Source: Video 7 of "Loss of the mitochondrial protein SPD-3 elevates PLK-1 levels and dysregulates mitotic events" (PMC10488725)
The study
The authors film the first division of one-cell C. elegans embryos, dissected from the mother, and compare wild type with spd-3(oj35), a temperature-sensitive, maternal-effect mutant with one amino acid changed in SPD-3. They examine spindle, chromosomes, ER and nuclear envelope.

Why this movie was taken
It is part of the description of the nuclear envelope in mitosis. Left panel, wild type; right panel, spd-3(oj35). Green is LMN-1::GFP (nuclear lamin, marking the lamina of the nuclear envelope); red is mCherry::histone H2B (chromosomes). A one-cell embryo starts with two pronuclei, one maternal and one paternal. Confocal stacks of 17 planes at 1 µm intervals were taken every 15 s; the caption does not say whether a projection or one plane is shown. Each panel has its own printed clock (apparently min:s), starting at 00:00; the two do not stay matched, so read them separately. Scale bar 10 µm.

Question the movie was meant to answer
How do the shape and the lamin signal of each pronucleus change during the first mitosis, and does this differ between wild type and mutant?

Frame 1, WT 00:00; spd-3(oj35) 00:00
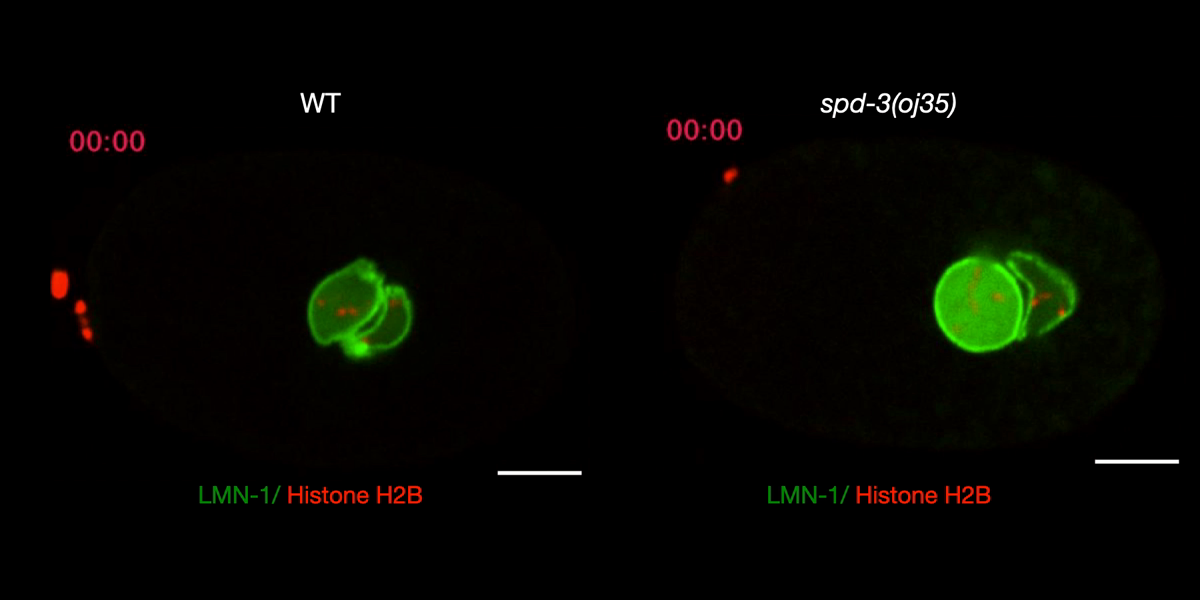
The one-cell embryo carries two pronuclei, each enclosed by membrane backed by a lamin meshwork, and must bring both parental genomes onto one spindle. From other work, the pronuclei meet posteriorly, then move to the center and rotate with their centrosomes. Microtubules pull on the envelopes, while PLK-1 phosphorylates lamin to loosen the lamina. Disassembly is gradual, the male pronucleus becomes permeable first even in wild type, and the membranes between the pronuclei must open for the chromosomes to mix [PMC8956289]. The experiment asks whether losing normal function of SPD-3, a mitochondrial protein, disturbs this remodeling, and whether both pronuclei are affected equally.

Both embryos appear to be in prophase: histone H2B marks condensed chromosomes inside still-outlined laminae, and the pronuclei are already pressed together. Polar body DNA marks the presumed anterior, so the pronucleus facing it is probably maternal. In wild type the pair lies near the center, both laminae are indented and folded as if yielding to force, and internal LMN-1 is only about 1.3 times higher in the maternal pronucleus. In spd-3(oj35) the pair remains posterior; the maternal pronucleus is larger, nearly spherical and about 2.6 times richer in internal LMN-1 than its angular paternal partner. This could be an exaggeration of the normal paternal-first permeabilization, unequal lamin import or uneven pulling; the clocks do not establish that the embryos are at the same stage.

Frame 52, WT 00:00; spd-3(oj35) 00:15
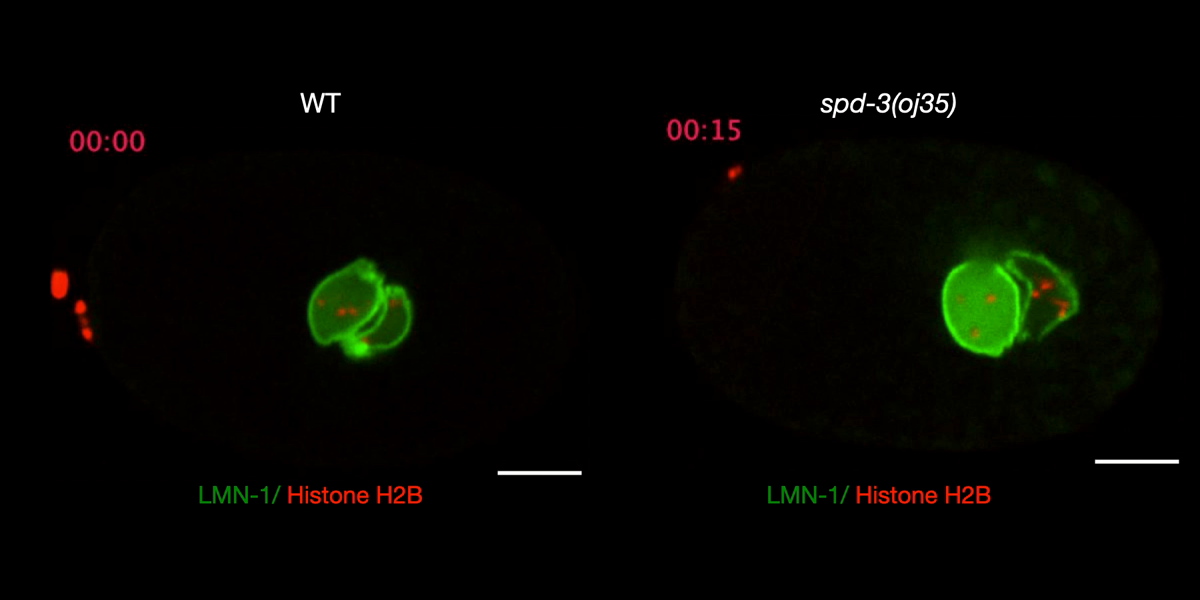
In the mutant, the maternal pronucleus begins to yield to force. Within 15 s its nearly round lamina narrows along the embryo's long axis and is drawn into a blunt corner beside its partner. Microtubules from a centrosome at that corner are probably pulling on an envelope that is losing tension or stiffness, although centrosomes are unlabelled here. At the opposite end of the boundary the lamin rim is weak, as it already was at the start, and a faint LMN-1 haze lies just outside. The second centrosome probably sits there: in the same study's mutant films of membrane markers, membrane gathers around centrosomes at the two ends of the boundary, and in wild type lamin is lost first near centrosomes [PMC8956289]. Envelope curving out of focus could also weaken the rim.

The maternal interior is still much richer in LMN-1 than its partner, but both interiors are already dimming, by about 10% and 30%, so soluble lamin may be starting to leave while the outlines hold. The paternal lamina remains angular. Histone-marked chromosomes are rearranged in both, probably by movement within the nucleus or through the focal plane; none has visibly crossed between them. Wild type has not advanced, so relative timing cannot yet be judged.

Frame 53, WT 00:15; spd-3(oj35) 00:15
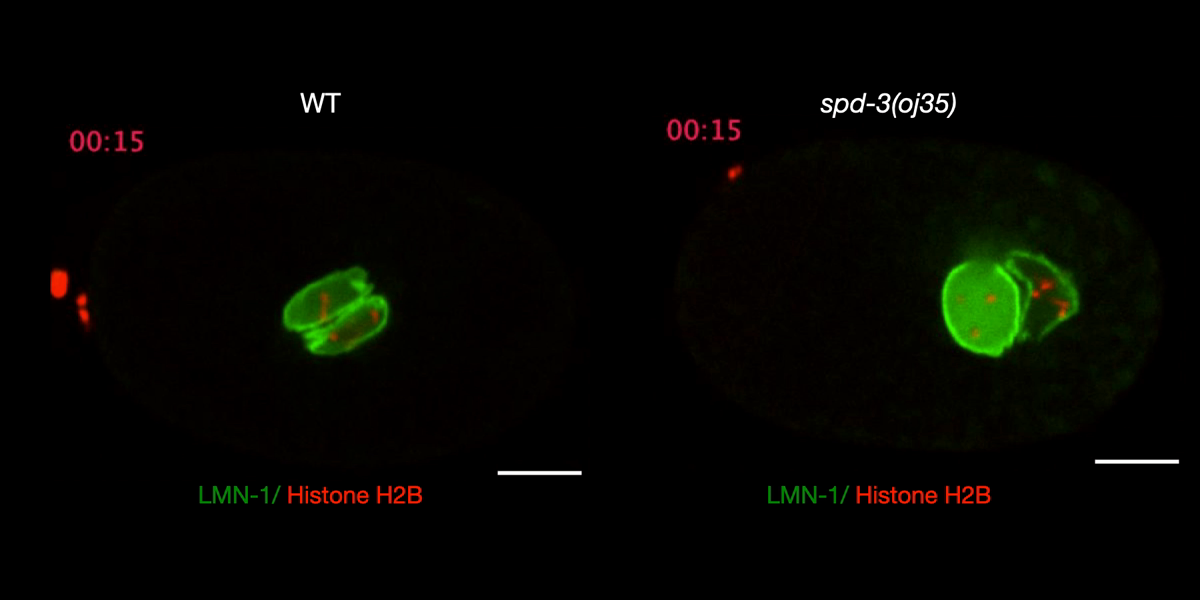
In wild type, the joined pronuclei are centering and rotating while their envelopes give way to force. Within 15 s the pair moves about 3 µm anteriorly to mid-embryo, and the boundary between the pronuclei swings toward the embryo's long axis. From other work, centrosomes sit at the two ends of that boundary, and dynein pulling on their microtubules turns the whole complex to set the spindle axis. Here the laminae crumple at both ends, where the centrosomes probably press and pull.

Both pronuclei also flatten against each other and now look similar in size, as expected if both laminae soften together, though rotation through the focal plane could add to this. The laminae remain essentially closed, with LMN-1 still at the rim and inside, so softening precedes dispersal. Maternal chromosomes form a bar reaching the boundary, perhaps early congression, but none visibly crosses. The mutant's clock has not advanced, so its unchanged posterior pair says nothing about delay.

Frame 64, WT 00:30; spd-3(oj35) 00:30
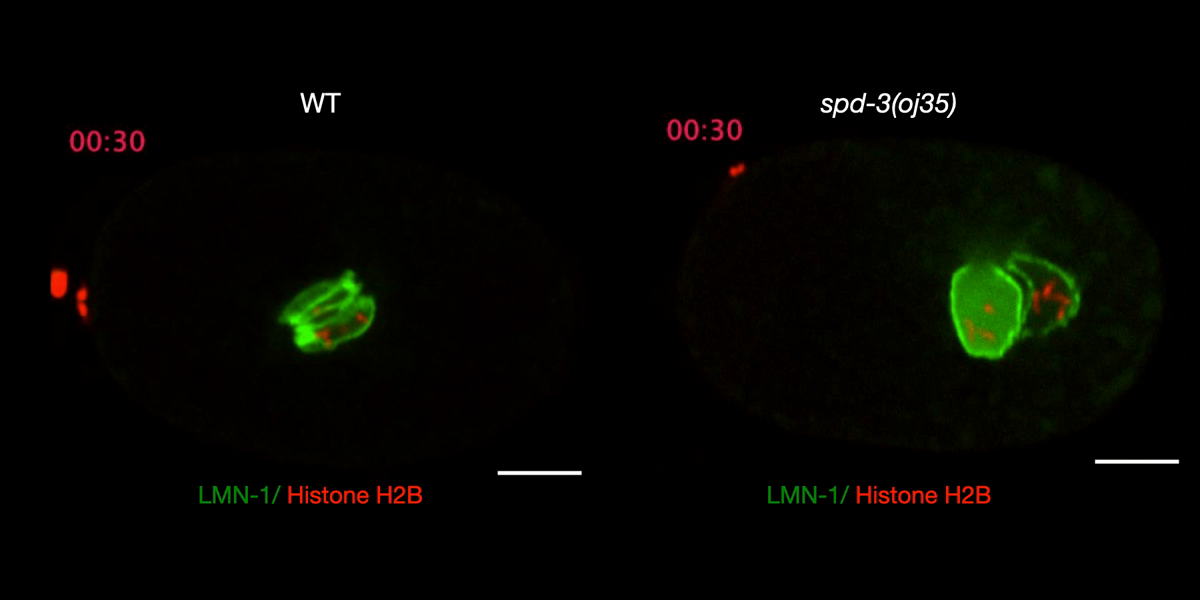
In wild type, both pronuclei are losing volume as well as stiffness. Within 15 s the pair becomes smaller and narrower, its outlined area falling by about a fifth, and its laminae fold into bright creases, most strongly at the anterior end, where a centrosome probably presses. Shrinkage with crumpling suggests that the contents are escaping or import is failing as nuclear pores come apart, though rotation through focus may contribute. LMN-1 still outlines both pronuclei, so the lamina is buckling ahead of its dispersal.

In spd-3(oj35), the maternal pronucleus now follows: its curved sides flatten and its blunt corner broadens into a flat end, as if the envelope were losing tension. Its interior remains the richer of the two, yet its LMN-1 drops by another sixth while cytoplasmic LMN-1 rises slightly, which favors gradual release over bleaching. The weak stretch of rim still faces the LMN-1 haze, so lamin may be loosening beside a centrosome, although envelope tilted out of focus remains possible. The paternal lamina is thinner and patchier, around rod-like condensed chromosomes. No chromosomes visibly cross, and the pair remains posterior.

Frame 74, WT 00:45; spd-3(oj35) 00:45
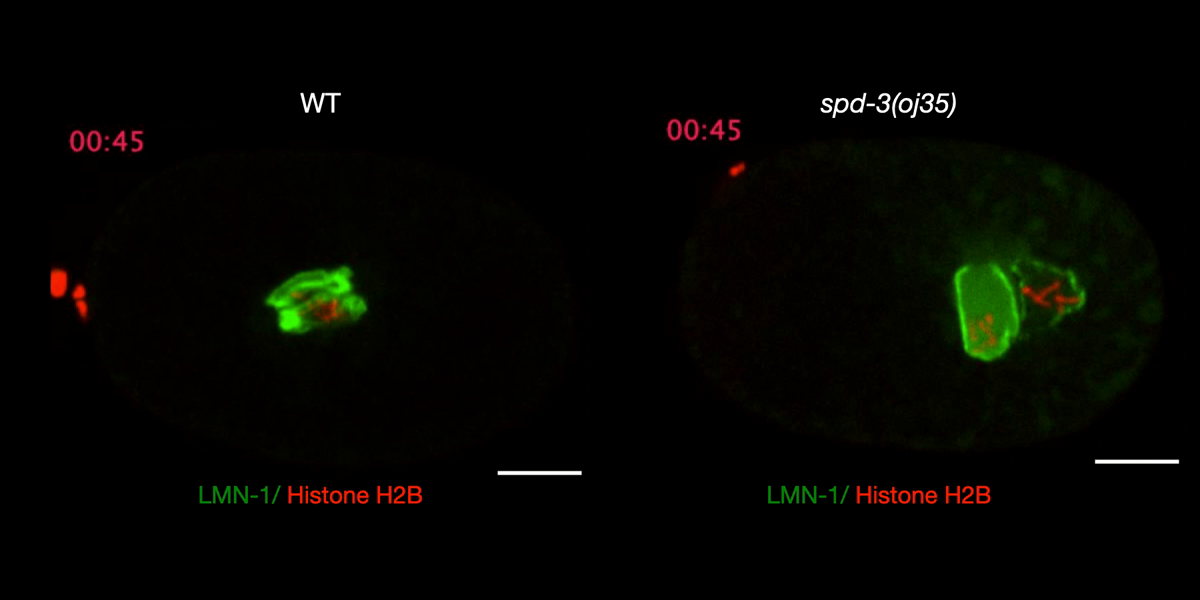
In wild type, chromosomes are gathering toward the middle of the nuclear pair, probably as spindle microtubules reach them. In the more clearly seen pronucleus, probably the paternal one, histone clusters that lay at opposite ends 15 s ago now form one central group, while lamin thins along its outer side and concentrates in creases at both ends, near the presumed centrosomes. The boundary between the pronuclei is almost along the embryo's long axis, so rotation is nearly complete.

In spd-3(oj35), both pronuclei are losing lamin, but the paternal lamina fails first. It collapses into a patchy outline around extended chromosomes, as if disassembling. The maternal pronucleus narrows and keeps most of its rim, with its chromosomes gathered opposite the weak rim. Its internal LMN-1 is now about 40% below its starting level, and the cytoplasm has brightened, so its soluble pool is leaking out or no longer being re-imported before the lamina breaks up. The pair remains posterior with its boundary transverse, consistent with the spindle-alignment defects reported previously for spd-3.

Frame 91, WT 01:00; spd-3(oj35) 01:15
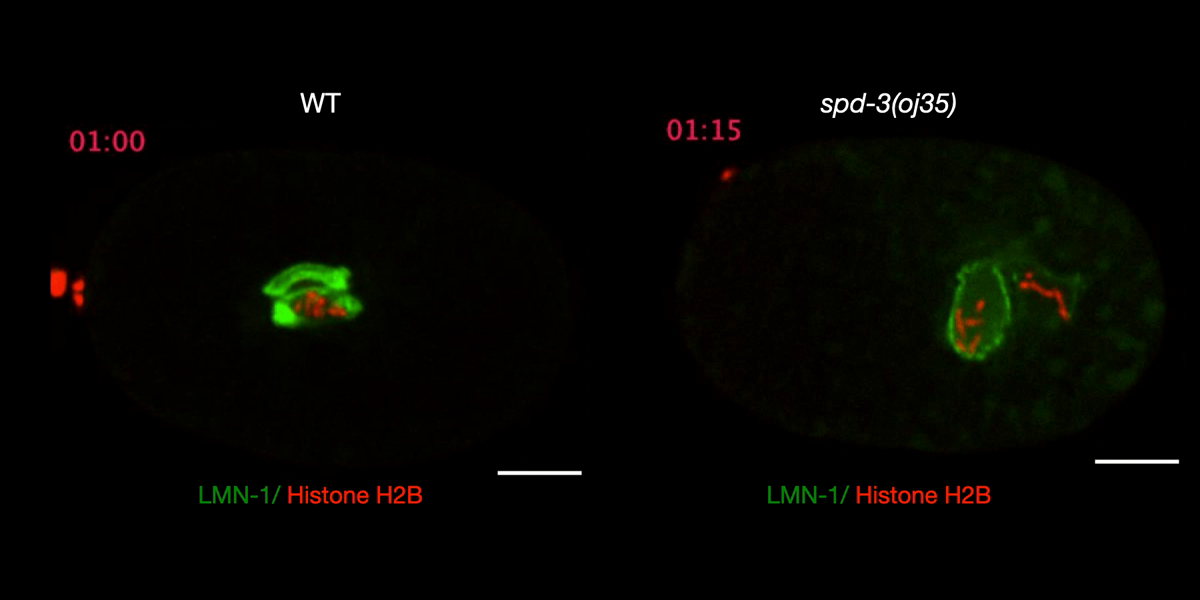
In spd-3(oj35), the paternal chromosomes lose their lamina while the maternal ones are still enclosed. Over 30 s the paternal lamina fades to scraps, and its scattered rods draw together into a single bent line, probably as microtubules begin to reach them; one line at one moment does not yet show a stable plate. The maternal lamina thins and becomes beaded and scalloped, and its internal LMN-1 falls by more than half but stays above the cytoplasm, which brightens. Its soluble pool is therefore dispersing into the cell, probably as nuclear pores come apart. The maternal chromosomes remain separate, unaligned rods at one end. A faint rim now crosses the earlier weak stretch, so lamina was probably present there but thin or tilted.

In wild type, 15 s completes rotation, setting the boundary along the embryo's long axis. The probable paternal pronucleus, traced from its position away from the polar bodies, has little lamin left around its outer side as its chromosomes spread along the boundary, while its maternal partner flattens into a crescent that is still brightly outlined. The paternal lamina thus also thins first in wild type, but both pronuclei collapse at nearly the same time.

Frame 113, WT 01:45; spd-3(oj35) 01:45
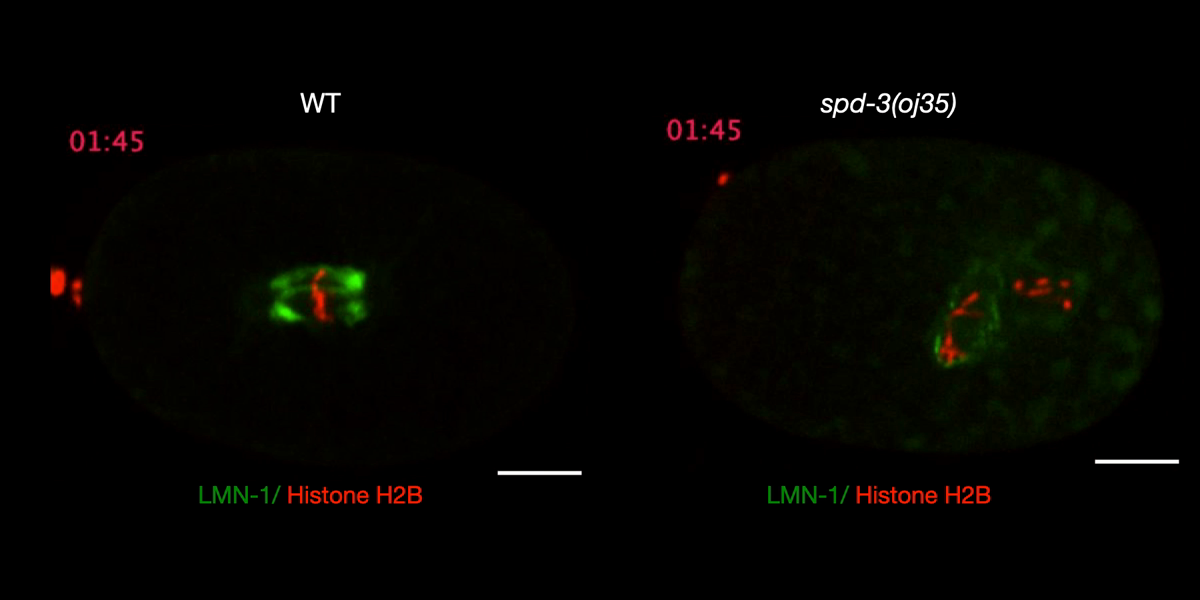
In wild type, the two parental genomes now share one metaphase plate, although lamin still runs between them. Over 45 s the chromosomes in the probable paternal pronucleus compact into a bar across the embryo's long axis, and by 01:30 histone continues on the maternal side, forming one nearly straight line. The boundary lamin thins but stays continuous where the plate crosses it. Each set therefore seems to have aligned on its own side, probably captured by microtubules entering near the poles; in the study's wild-type membrane film, too, a plate forms across an intact boundary, and in other work the membranes part only after alignment [PMC8956289]. The remaining LMN-1 is brightest in folds at the ends facing the presumed spindle poles.

In spd-3(oj35), the maternal lamina catches up in 30 s, shrinking to a tapered, broken outline as its internal LMN-1 falls almost to cytoplasmic level. Yet the maternal chromosomes stay unaligned along one side, about 4.5 µm from the paternal set, whose line has broken into separate rods. Lamina loss alone evidently does not unite the genomes; they also have to be gathered onto one spindle, and the transverse pair may make that harder.

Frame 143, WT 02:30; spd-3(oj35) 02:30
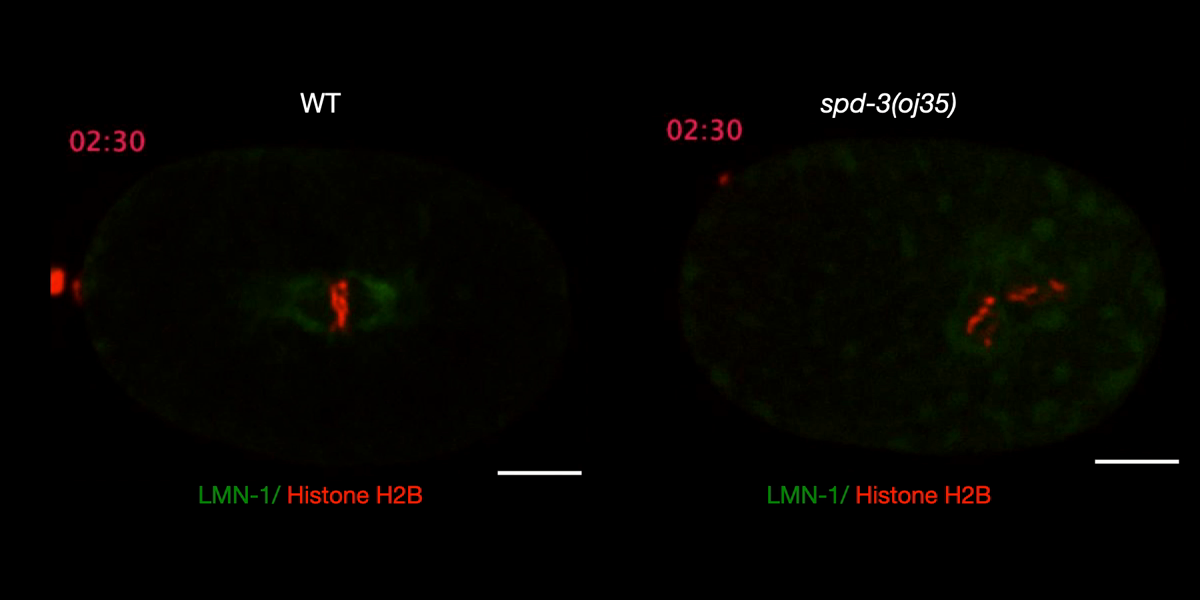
In wild type, the lamina disperses only after both genomes share a plate. The chromosomes tighten into a straight metaphase plate by 02:00 while LMN-1 still marks the ends and the boundary between the pronuclei. By 02:15 the boundary is no longer distinct, and by 02:30 the remaining lamin has faded to a faint lens around the plate, probably remnants on membrane surrounding the spindle. Over the whole interval the plate also moves about 2.5 µm posteriorly and the lens lengthens toward the posterior, consistent with cortical pulling on the spindle.

In spd-3(oj35), the order is reversed: the structured lamina goes before any shared plate exists. Bright maternal rim is reduced to a few beads by 02:00 and is lost by 02:15, leaving only a faint LMN-1 halo around the maternal chromosomes, about three times the nearby cytoplasm and probably held on residual membrane. The maternal rods cluster, the paternal rods form a line at an angle to them, and the gap shrinks from about 4.5 to 1.6 µm. Spindle microtubules are probably gathering both sets; in the study's tubulin film of another mutant embryo, microtubules from both poles reach chromosome groups lying on either side of the spindle. Union may therefore be delayed rather than blocked.

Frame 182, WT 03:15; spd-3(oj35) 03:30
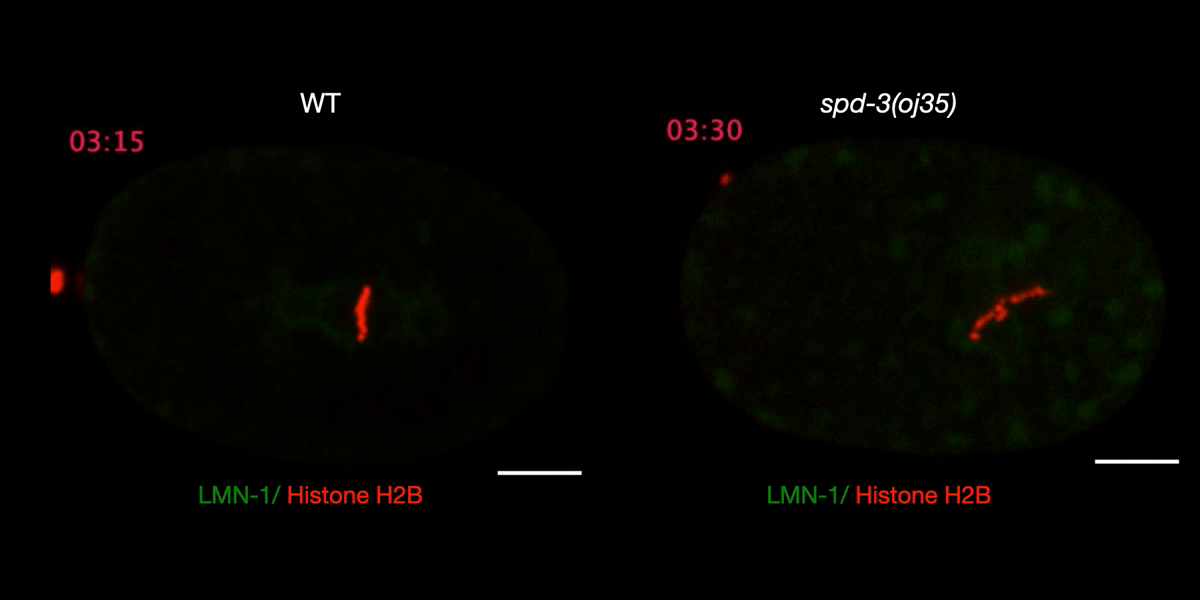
In spd-3(oj35), the two parental genomes finally come together on what looks like one metaphase plate, about 75 s after the bright lamina disappeared. The gap between them narrows to less than 1 µm by 03:00 and closes by 03:30. The looped maternal cluster straightens, so that both sets lie end to end in a bent line. This supports delayed union rather than permanent separation. It also suggests that microtubules can still capture and align both sets, though a bend and length of about 10.5 µm, versus 7 µm in wild type, suggest the two half-plates are not fully integrated. The line remains posterior and oblique, and the LMN-1 haze seen beside the pronuclei from the start now faces one side of it. That haze probably marks membrane around one pole of a tilted spindle, though the spindle is unlabelled here. A faint LMN-1 halo still lies around the maternal half.

In wild type, the plate tightens into a single bar and moves about 3 µm posteriorly, consistent with stronger posterior cortical pulling. LMN-1 fades further but still faintly outlines the spindle region and flares toward both poles. Neither embryo has visibly entered anaphase.

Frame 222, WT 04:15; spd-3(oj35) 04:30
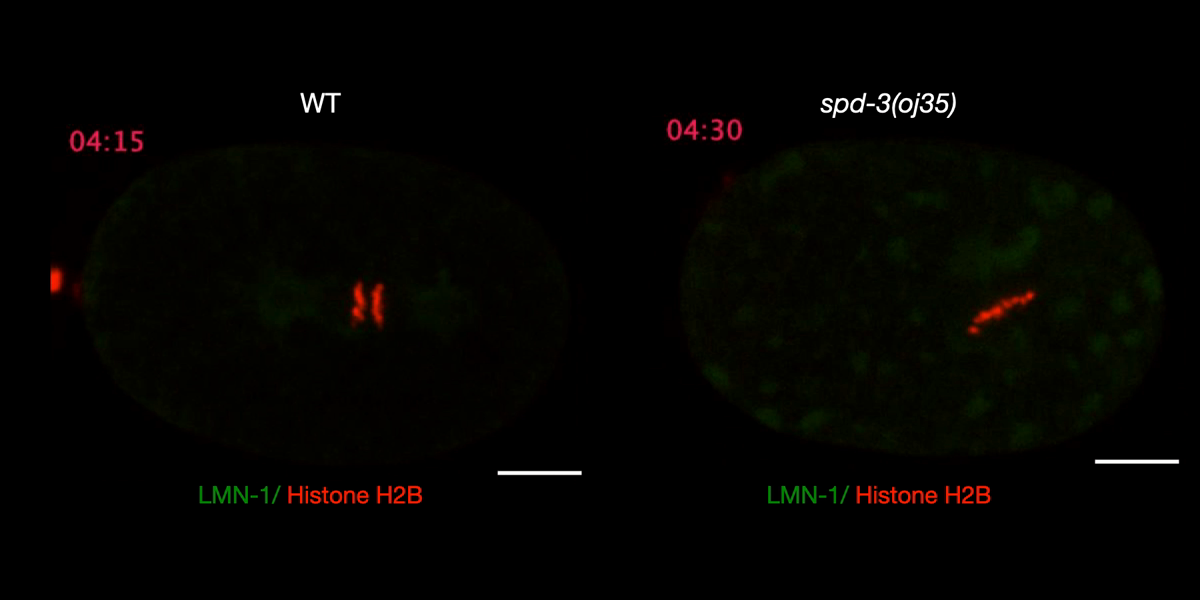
In wild type, the embryo enters anaphase: both parental genomes separate together. The plate stays one compact bar until 04:00, then 15 s later is two parallel sets about 2 µm apart, so separase has presumably cut cohesin. Each set remains a broad bar, as expected for holocentric chromosomes, whose kinetochores run along their length. LMN-1 has faded beside the chromosomes but lingers faintly near both presumed poles, probably on spindle-associated membrane; no lamina has re-formed.

In spd-3(oj35), the two parental sets are still integrating into one plate. Over 60 s the bent line straightens, thickens and shortens from about 10.5 to 9 µm, supporting delayed alignment rather than a permanent split. It remains posterior and oblique, with the LMN-1 haze of one presumed pole beside it, and shows no sister separation more than 2 min after its bright lamina was lost. Late chromosome attachment may be sustaining the spindle checkpoint, but the unmatched clocks cannot prove a delay in anaphase.

